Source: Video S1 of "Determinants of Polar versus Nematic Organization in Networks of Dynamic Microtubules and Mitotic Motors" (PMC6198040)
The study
The authors mix purified mitotic motors with dynamic microtubules in a cell-free system, and use computer simulations, to ask what decides how motors and microtubules arrange themselves.

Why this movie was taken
It is a basic test of human kinesin-5 KIF11, a plus-end-directed motor that crosslinks microtubules. The mix holds 30 µM pig brain tubulin, part of it labelled with CF640R (magenta), 27 nM KIF11-mGFP (green) and 1000 nM mCherry-CAMSAP3-C (not displayed), a human protein fragment that promotes microtubule formation and stabilises minus-ends. Microtubule formation is started by warming to 33°C in a passivated glass flow chamber; there are no cells. Single panel, spinning disc confocal, 20x objective. The printed clock is min:s, from 03:00 to 61:40, over 45 frames. Scale bar 100 µm.

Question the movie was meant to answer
How are the microtubules and the motor distributed in the chamber, and does this change over about an hour?

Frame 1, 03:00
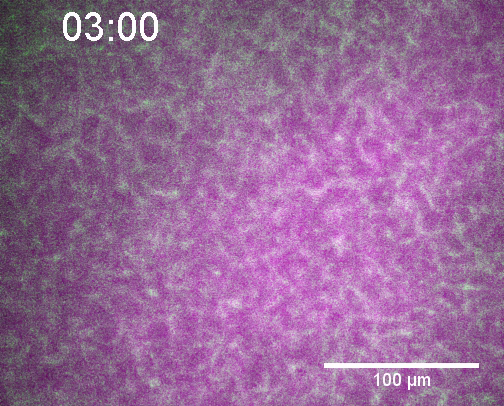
This is a minimal self-organising system of tubulin, the kinesin-5 KIF11 and a CAMSAP3 fragment. Warming lets tubulin assemble into polar microtubules, helped by CAMSAP3-C, which should also stabilise their minus-ends while the plus-ends grow. KIF11 is known as a tetramer with motor heads at both ends, so one molecule can walk slowly toward the plus-ends of two microtubules at once. It slides antiparallel pairs apart and can hold parallel pairs together. If motors collect at plus-ends and hold them together, the filaments could be drawn into asters; if sliding along the overlaps dominates, they could form extended bundles that push outward. The experiment asks which arrangement this mixture reaches.

At three minutes, microtubules have probably already assembled and started to associate, because faint, short, wavy strands and small patches run in many directions without a common axis. KIF11-mGFP is enriched on many of these strands, which suggests that it is already binding microtubules, but no poles or large motor clusters have formed. The strong tubulin haze between strands probably combines unpolymerised tubulin with unresolved or out-of-focus microtubules. Its broad central brightening may come from uneven illumination, so I would not read it as contraction. Filament polarity and sliding cannot be judged from this frame.

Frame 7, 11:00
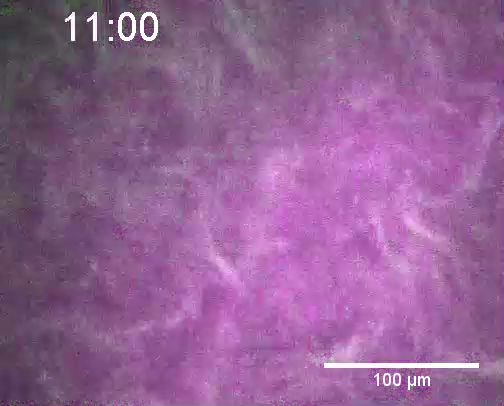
KIF11 and microtubules are organising into bundles rather than asters. The fine, randomly oriented mesh coarsens, and from about seven minutes fewer, longer streaks stand out, some tens of micrometres long. Several persist to eleven minutes. Both tubulin and KIF11-mGFP are enriched along them, with no compact motor focus or radial array. Probably KIF11 crosslinks filaments that meet, and growth, sliding and further captures merge short strands into bundles. This fits extensile bundling better than plus-end clustering, but it is early and polarity is unseen.

The whole network also travels together. It drifts about 70 µm in one direction over the eight minutes, at roughly 200 nm/s at first and 90 nm/s by eleven minutes, with little difference between regions. Motion this uniform points to bulk flow or stage drift, or to a connected network carried as a whole. It is not evidence of sliding within bundles, which human KIF11 drives at only about 27 nm/s between one antiparallel pair (PMC10987665). New network therefore enters the field, but single streaks can be followed for four minutes as they travel with it. Coarsening begins before the image smooths at 09:40; after that, compression may hide the remaining fine strands, so their loss cannot be measured. The haze still dominates, so much tubulin remains outside resolved bundles.

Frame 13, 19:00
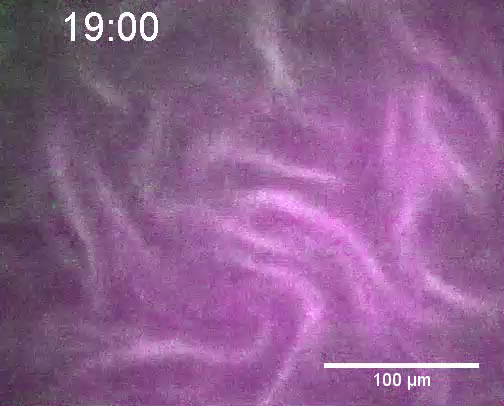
KIF11 and microtubules have now built long, curved bundles, while still forming no asters. Until about 13:40 the bundles are few and short. Between 13:40 and 16:20 they become distinct across much of the field, and by 19:00 some are continuous over about 100 µm, with neighbours running side by side. Tubulin and KIF11-mGFP both follow the bundles, without a separate motor focus. The dimmer spaces between them suggest that loose filaments are being gathered in.

The bundles also join and bend. Two separate strands, one oblique and one descending, become a single hooked bundle by 17:40, and between 15:00 and 19:00 this bend advances sideways by roughly 20–30 µm. Bundles toward the opposite side of the field move only about 13 µm, mostly in a different direction. The shared drift continues, but this uneven motion means the network is now deforming internally as well. Probably KIF11 slides antiparallel filaments apart, and the small displacements add up along a bundle until it lengthens and buckles against its connected surroundings. Microtubule growth or local flow could contribute, and bundles may enter the focal plane. Polarity remains unseen, so sliding is inferred.

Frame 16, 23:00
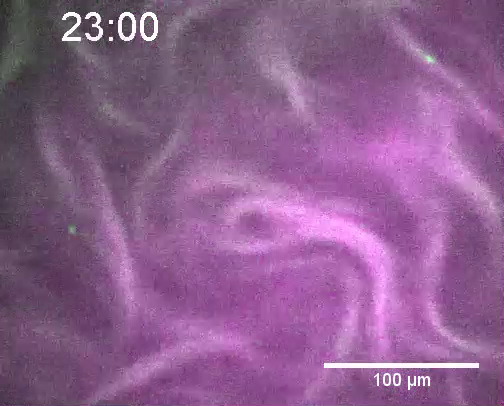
KIF11 and microtubules are now merging their bundles into fewer, thicker ones, which are still bending. The central bundle thickens as the separate bundle above it closes onto its flank, leaving their far ends splayed. On the opposite side, two near-parallel bundles converge into a forked strand. This looks like zippering, probably by KIF11 crosslinking bundles that touch, although bundles passing above one another could look similar.

The central bundle also steepens into a sharp bend, and its looped end tightens. The hook inside it shifts about 25 µm, or roughly 100 nm/s, faster than the 27 nm/s at which human KIF11 slides one antiparallel pair (PMC10987665). Many sliding overlaps could add up to this, but a motor speck away from the bundles drifts about 19 µm in the same four minutes, roughly 80 nm/s, so flow could account for much of the displacement. The changes in shape support internal extension and buckling better than displacement does.

A compact KIF11-mGFP spot sits on one bundle without gathering microtubules around it, so it is probably an aggregate rather than an aster centre.

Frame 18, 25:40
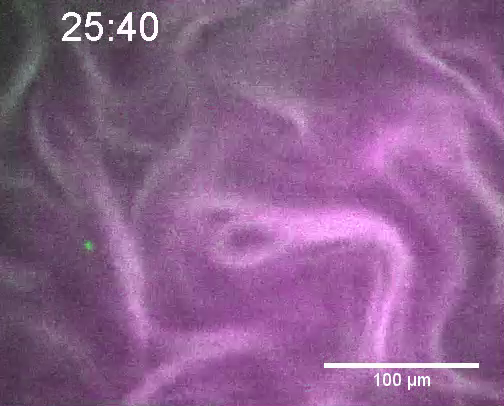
KIF11 and microtubules are continuing both to zip bundles together and to buckle them. The side strand next to the descending arm of the central bundle closes onto it, leaving only a narrow split near the bend. The forked pair across the field also joins more fully.

The central bend pushes outward by about 15 µm and sharpens, while the loop at the other end shifts slightly the opposite way. The roughly 20 µm gained between them fits extension of the bundle, probably by KIF11 sliding antiparallel microtubules. Unbending or slack drawn from beyond the field could also contribute, so growth in total length is unproven. The neighbouring bundle outside the bend moves outward too, so it may be pushed by contact or carried by fluid. The free speck again drifts about 15 µm, alongside the forked bundle, so local flow still matters.

The KIF11-mGFP spot dims almost to the level of its bundle, which persists unchanged. The bundle therefore does not depend on the spot, although the spot may simply have left focus. No asters have formed.

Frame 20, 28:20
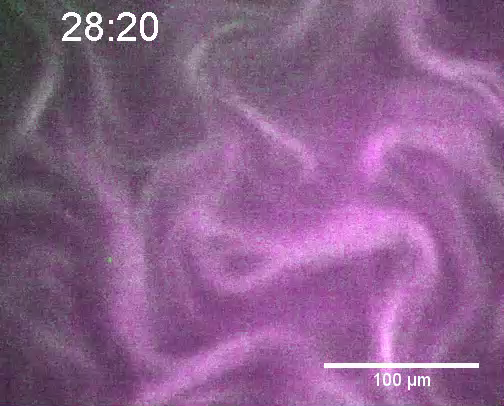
KIF11 and microtubules are buckling their bundles further. The central bend pushes outward by another 15 µm or so at a steady pace, while the loop at its other end opens and swings sideways by a similar distance. The descending arm is still nearly straight at 27:00, but by 28:20 it has folded into an S, although its lower visible part moves only a few micrometres. This differential bending is hard to explain by uniform drift. It fits a lengthening bundle compressed against resistance, probably because KIF11 slides antiparallel microtubules apart, although shear flow or slack fed in from elsewhere could contribute.

Across the field, a once straight bundle near the edge bends sharply, and the formerly forked bundle curves and broadens. Broadening with dimming could mean loosening or loss of focus, so I would not read it as further thickening. The KIF11-mGFP speck drifts about 16 µm, so some motion remains shared with the fluid. There is still no aster or motor-rich pole.

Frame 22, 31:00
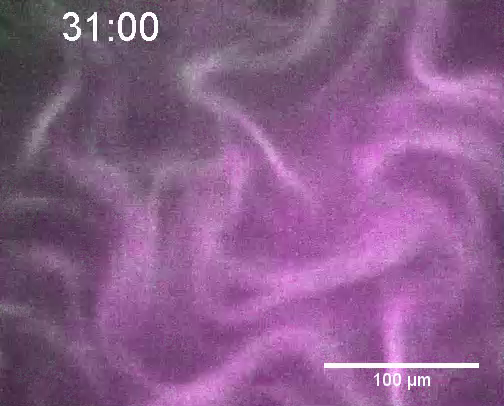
KIF11 and microtubules are folding their bundles further, and the network now seems to be deforming out of the focal plane too. The looped end and middle of the central bundle shift roughly 20 µm toward the arched bundle below, which barely moves, so bulk drift alone cannot explain the narrowing gap. The outer bend pushes farther out but fades by 31:00, leaving the lower arm apparently cut off. That arm stays sharp and nearly in place, so the bend has probably buckled out of focus or splayed, rather than the bundle having broken.

Elsewhere, a rounded bend in a thin bundle tightens into a V, and the bundle near the edge sharpens toward a right angle. Compression from KIF11-driven sliding would fit, with flow contributing. The formerly forked bundle widens, bulges and dims, again suggesting splaying or defocus rather than recruitment. The motor speck fades from view after a further drift, and no asters have appeared.

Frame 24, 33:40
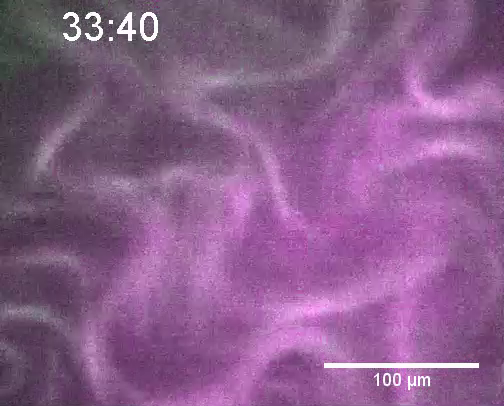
KIF11 and microtubules are still deforming as a connected network, and parts of it are being driven against each other. The central bundle moves another 15–20 µm toward the arched bundle, whose crest hardly shifts, until one end reaches it with almost no gap. The arch narrows and steepens as well. Crosslinking could now zip the two together, but they may only overlap at different depths. Several other bundles move the same way by about 10 µm or more, so part of this may be flow or collective network motion; the nearly stationary arch rules out uniform drift.

The thin V-shaped bundle loses its sharp apex while its straight arm bows and then bends near its end, as expected if KIF11 sliding compresses it, although shear could do this too. The arm that looked cut off now blurs and the outer bend stays lost, while curved strands elsewhere sharpen. Out-of-plane motion is therefore more likely than breakage or disassembly. No asters have formed.

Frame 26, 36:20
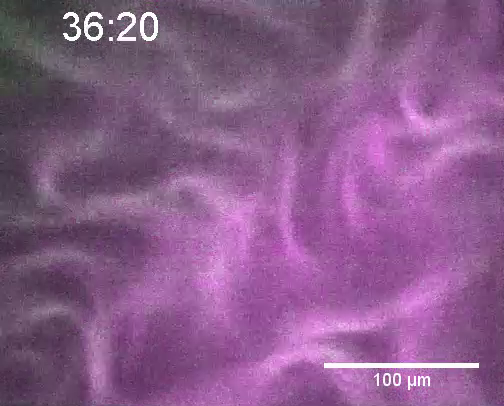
KIF11 and microtubules are still folding their bundles, and the central bundle now appears joined to the arch below. Its end runs smoothly into the arch's flank, leaving a narrow wedge between their other arms. Both shift about 10 µm the same way through the interval, whereas earlier the arch hardly moved. This favours crosslinking, probably by KIF11, over simple overlap at different depths, although shared flow is possible.

The thin bundle's bowed arm bends into an elbow by 35:00. Its outer segment then turns further and its visible end advances roughly 20 µm, while the stretch at the elbow fades. Compression from KIF11-driven sliding would fit this folding, but flow may help, because a hooked bundle nearby moves a similar way by about 12 µm. Arches at the opposite side barely shift, so uniform drift is excluded.

A hairpin becomes continuous and new curved strands sharpen from haze, through refocusing or further bundling. No asters have formed.

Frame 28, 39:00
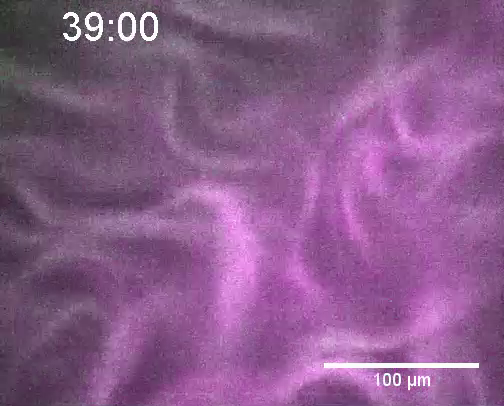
KIF11 and microtubules appear to be gathering more material into bundles as the network keeps buckling. In the middle of the field, two diffuse, offset strands line up by 37:40 and form one continuous, brighter band about 20 µm wide by 39:00. KIF11 crosslinking could have zipped them together, but a folded sheet turning into focus would look similar. The band is elongated, with no radiating filaments or separate KIF11-mGFP focus, so it is not an aster.

Beside it, the upper half of a thin bundle swings outward by roughly 15 µm while its elbow hardly moves, turning a gentle hook into an S. Internal extension by KIF11 sliding would fit, with shear as an alternative. Nearby, an upright strand and a hooked bundle shift in opposite directions, by about 10–15 µm, and end up close to a newly distinct oblique strand. Uniform drift cannot produce that convergence.

The hairpin loses its upper arm, probably by opening or leaving focus. The joined bundle and arch move together again, by about 10 µm, consistent with a link, although the bundle dims in part.

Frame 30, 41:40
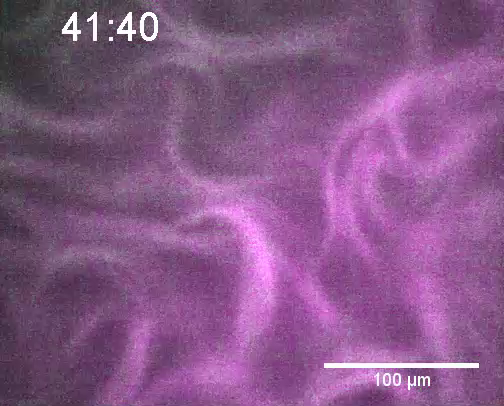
KIF11 and microtubules are linking their bundles into a branched network while parts of it keep buckling. The broad middle band narrows into a sharper, more strongly bowed bundle and moves roughly 15–20 µm. KIF11-driven compaction and extension would fit, although a sheet turning edge-on would look similar.

The neighbouring S-shaped bundle separates at its elbow. By 40:20 its upper half is continuous with the oblique strand, and by 41:40 it touches the hooked bundle, closing a gap of about 20 µm. Its lower half meanwhile converges on the bowed band, forming a Y. KIF11 may be zippering these contacts, but the S could always have been two strands at different depths, which weakens my earlier reading that it bent by internal extension.

Several bundles on the opposite side shift 10–20 µm while the nearby arch crest hardly moves, so uniform drift cannot explain this; network strain or local flow could. The junctions lack distinct KIF11-mGFP foci and radial arrays, so they are not asters.

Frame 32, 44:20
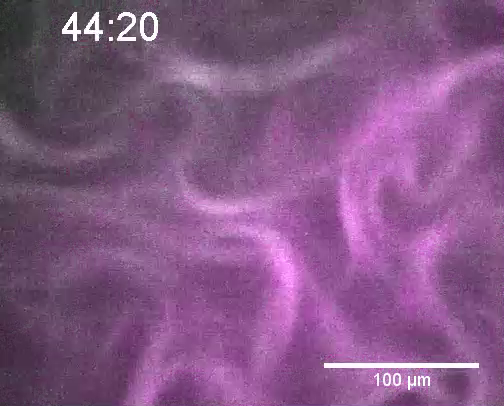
KIF11 and microtubules are carrying the linked network along together while still bending and merging individual bundles. The bowed band, its oblique partner in the Y and the curved bundles above them shift the same way by about 10–18 µm. The Y therefore moves as a unit, which supports a real link, although flow carrying both arms would look the same. A nearby arch crest hardly moves, so this is not uniform drift.

Two touching strands of the hooked bundle become one thicker arm, as expected if KIF11 zippers them. Across from it, a fairly straight bundle is kinked by 43:00 and forms an open V by 44:20. Its lower arm swings outward by roughly 15–20 µm while the apex stays nearly in place, which fits compression from KIF11 sliding, or shear, with refocusing perhaps revealing the upper arm.

Tubulin and KIF11-mGFP remain in elongated bundles, without asters.

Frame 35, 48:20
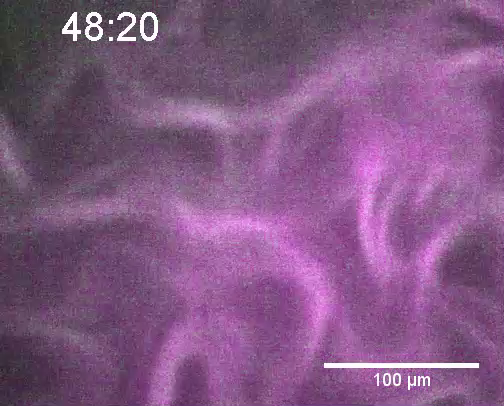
KIF11 and microtubules are joining more bundles into a continuous network while it keeps folding. The cup-shaped bundle sinks about 10 µm towards the bowed band; they are clearly separate at 45:40, only a few micrometres apart at 47:00 and one smooth S-shaped bundle by 48:20. KIF11 zippering would fit, although overlap at different depths could look similar.

Meanwhile, the bowed band bulges sideways by roughly 25 µm, further than the neighbouring hooked bundle, which moves about 13 µm the same way. The V's apex hardly shifts, so the gap between hook and V narrows. This uneven motion fits extension by KIF11 sliding against resistance, with flow or pulling by the linked network also contributing. The upper bundle descends about 25 µm and the arch below narrows, so the network is deforming on both sides. The oblique arm of the Y fades as the band bulges towards it, so that link has either merged, loosened or left focus.

The hooked arm is again clearly two parallel strands, so my earlier reading that they had zippered into one was premature; they may have overlapped or since loosened. No asters have formed.

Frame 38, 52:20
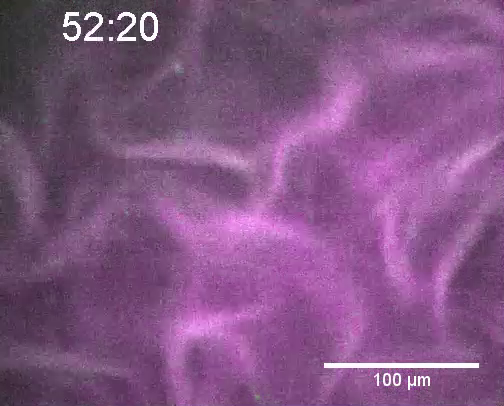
KIF11 and microtubules are drawing the upper bundle network onto the central bowed bundle and buckling what lies between them. A faint downward arm of the upper network reaches the bowed bundle's crest by 51:00. By 52:20 it is a sharper, step-shaped strand, making a new branch point without a KIF11-mGFP focus. The upper bundle descends about 25 µm while the crest sinks only a few micrometres, so the strand is probably compressed, although it could also have turned into focus. KIF11 crosslinking would fit the junction, but overlap at different depths cannot be excluded.

From 49:40, a motor speck descends about 15 µm, matching the upper bundle. This suggests shared flow or network motion rather than local sliding alone. The bowed bundle's flank bulges another 20 µm or so and fades, and its opposite tail swings down, as expected if it extends and splays or leaves focus. The arch below opens and gains a distinct side branch. Still no asters have formed.

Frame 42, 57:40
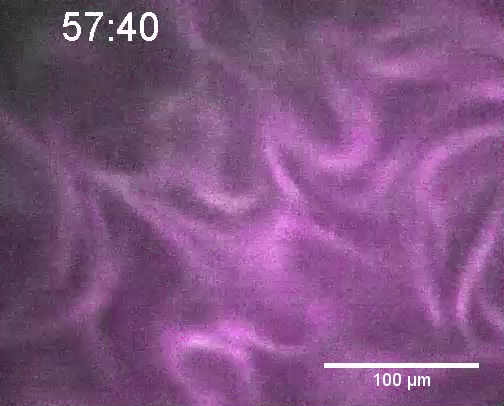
KIF11 and microtubules are still folding the linked network, and the strand between the upper network and the central bundle crumples from a step into a tight, N-shaped fold. Its upper part sinks about 25 µm into a trough, while the bend beside it stays at nearly the same height. This progressive folding supports compression over mere refocusing. The lower junction shifts roughly 20 µm sideways yet stays attached, which strengthens the case for a crosslinked contact.

KIF11 sliding could drive the buckling, but flow or collective network motion probably contributes: the motor speck sinks about 20 µm before fading, and a nearby bundle sags by a similar amount into a cup, its far end moving less.

The hooked bundle becomes continuous with its neighbour, forming one arch, and the side branch below bends into a wave. On the opposite side, strands resolve into a branched junction, through zippering or refocusing. With several strands meeting but no KIF11-mGFP focus, it is a network node rather than an aster.

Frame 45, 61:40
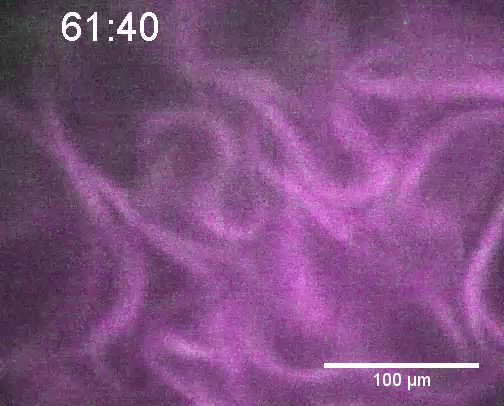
KIF11 and microtubules end the hour still remodelling a connected network of bundles, though more slowly: the network's typical speed is about 55 nm/s, down from about 90 nm/s twenty minutes ago. The tight N-shaped fold closes: its trough sinks about 20 µm, and by 61:40 the trough's near arm lies against the diagonal strand, blurring the crest between them. KIF11 zippering would fit, but depth overlap would look similar. The trough's other side meets the neighbouring arch, whose descending limb largely fades by 60:20, so that limb may have reoriented or left focus.

A nearby cup sinks by a similar distance, suggesting shared flow or network motion, yet the loop above it descends only about half as far, so the S they form lengthens. Opposite, the fork's stem extends towards its arms as one arm bows outward by roughly 15–20 µm, consistent with zippering plus compression.

Across the movie, KIF11-mGFP stays along microtubules as a fine mesh becomes long, buckling, branched bundles, without asters. This favours extensile sliding over plus-end clustering, although polarity and sliding were never seen directly.

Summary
KIF11 appears to gather growing microtubules into bundles that lengthen, buckle and join into a network. Its two pairs of heads are known to crosslink microtubules and slide antiparallel ones apart. At 03:00, microtubules form a fine, randomly oriented mesh with KIF11-mGFP on many strands. By 11 minutes the mesh has coarsened into streaks while the whole network drifts about 70 µm in one direction, which is transport rather than sliding. By 19:00 some bundles are continuous over about 100 µm. The shared drift has by then weakened, while motion relative to it has risen from about 25 to 60 nm/s by 23 minutes, so the network deforms internally once bundles exist. From 19 to 26 minutes neighbouring bundles close onto one another and thicken, probably by KIF11 zippering. Bends sharpen and fold through about 34 minutes, often beside parts that hardly move, so uniform drift cannot explain them. From 36 minutes bundles meet in branched junctions, and folding continues, more slowly, to 61:40. Compression from sliding would fit, but microtubule growth, uneven fluid flow and loss of focus also contribute or could mimic parts of it. No asters form in the field.

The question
Microtubules start as a nearly uniform, disordered mesh (03:00) and become long, curved bundles (19:00, 25:40), then a branched network that is still changing at the end (44:20, 61:40). KIF11-mGFP lies along the microtubules rather than in poles; its few compact specks gather no microtubules around them. The movie answers the overall arrangement and its change clearly: bundles, not asters. A companion movie of the same series, apparently with less tubulin, shows that asters would be recognised: there KIF11 gathers into cores about three times brighter than their surroundings, whereas here its local peaks stay near 1.5 times. Simulations with a KIF11-like motor also find that long or dense microtubules favour extensile bundles over asters (PMC9958361). The movie answers the motor's distribution only partly, because video compression makes the two signals share fine detail, so enrichment within a bundle is unresolved. It does not show the mechanism, since polarity and sliding are unseen and there is no motor-free control.

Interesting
1. KIF11-mGFP dims more than tubulin over the hour, by about 25% against 15%. A companion movie with a different network dims by nearly the same amounts, so bleaching or another imaging cause is likely. On bundles, KIF11's contrast does not fall; tubulin's roughly triples, as expected if tubulin moves from haze into bundles while a fixed motor pool spreads over more polymer. I am fairly sure of the trend and only moderately sure of the causes. Unmerged intensities, with a less frequently exposed control field, would separate them.

2. The network never settles within the hour, but it slows, from about 90 nm/s near 30 to 40 minutes to about 55 nm/s at the end. Motors may keep injecting stress as bundles lengthen, buckle and rejoin, as in active nematics, with fuel, growth or light damage running down; or chamber flow may stir it and decay. A free motor speck moved at 80–100 nm/s between 19 and 28 minutes, as fast as the bundles, so flow is not negligible. I am confident in the remodelling and its slowing, but not in the cause. Adding a KIF11 inhibitor midway, with tracer beads to report flow, and bleaching stripes across bundles would test it.

3. Some junctions travel with their attached bundles (Y at 44:20; lower junction at 57:40) without a motor focus. They may be crosslinked nodes held by distributed KIF11, though I am only moderately sure, because depth overlap looks similar and one arm of the Y faded by 48:20. Confocal z-stacks, and imaging CAMSAP3-C as a possible minus-end marker, would test contact and polarity.

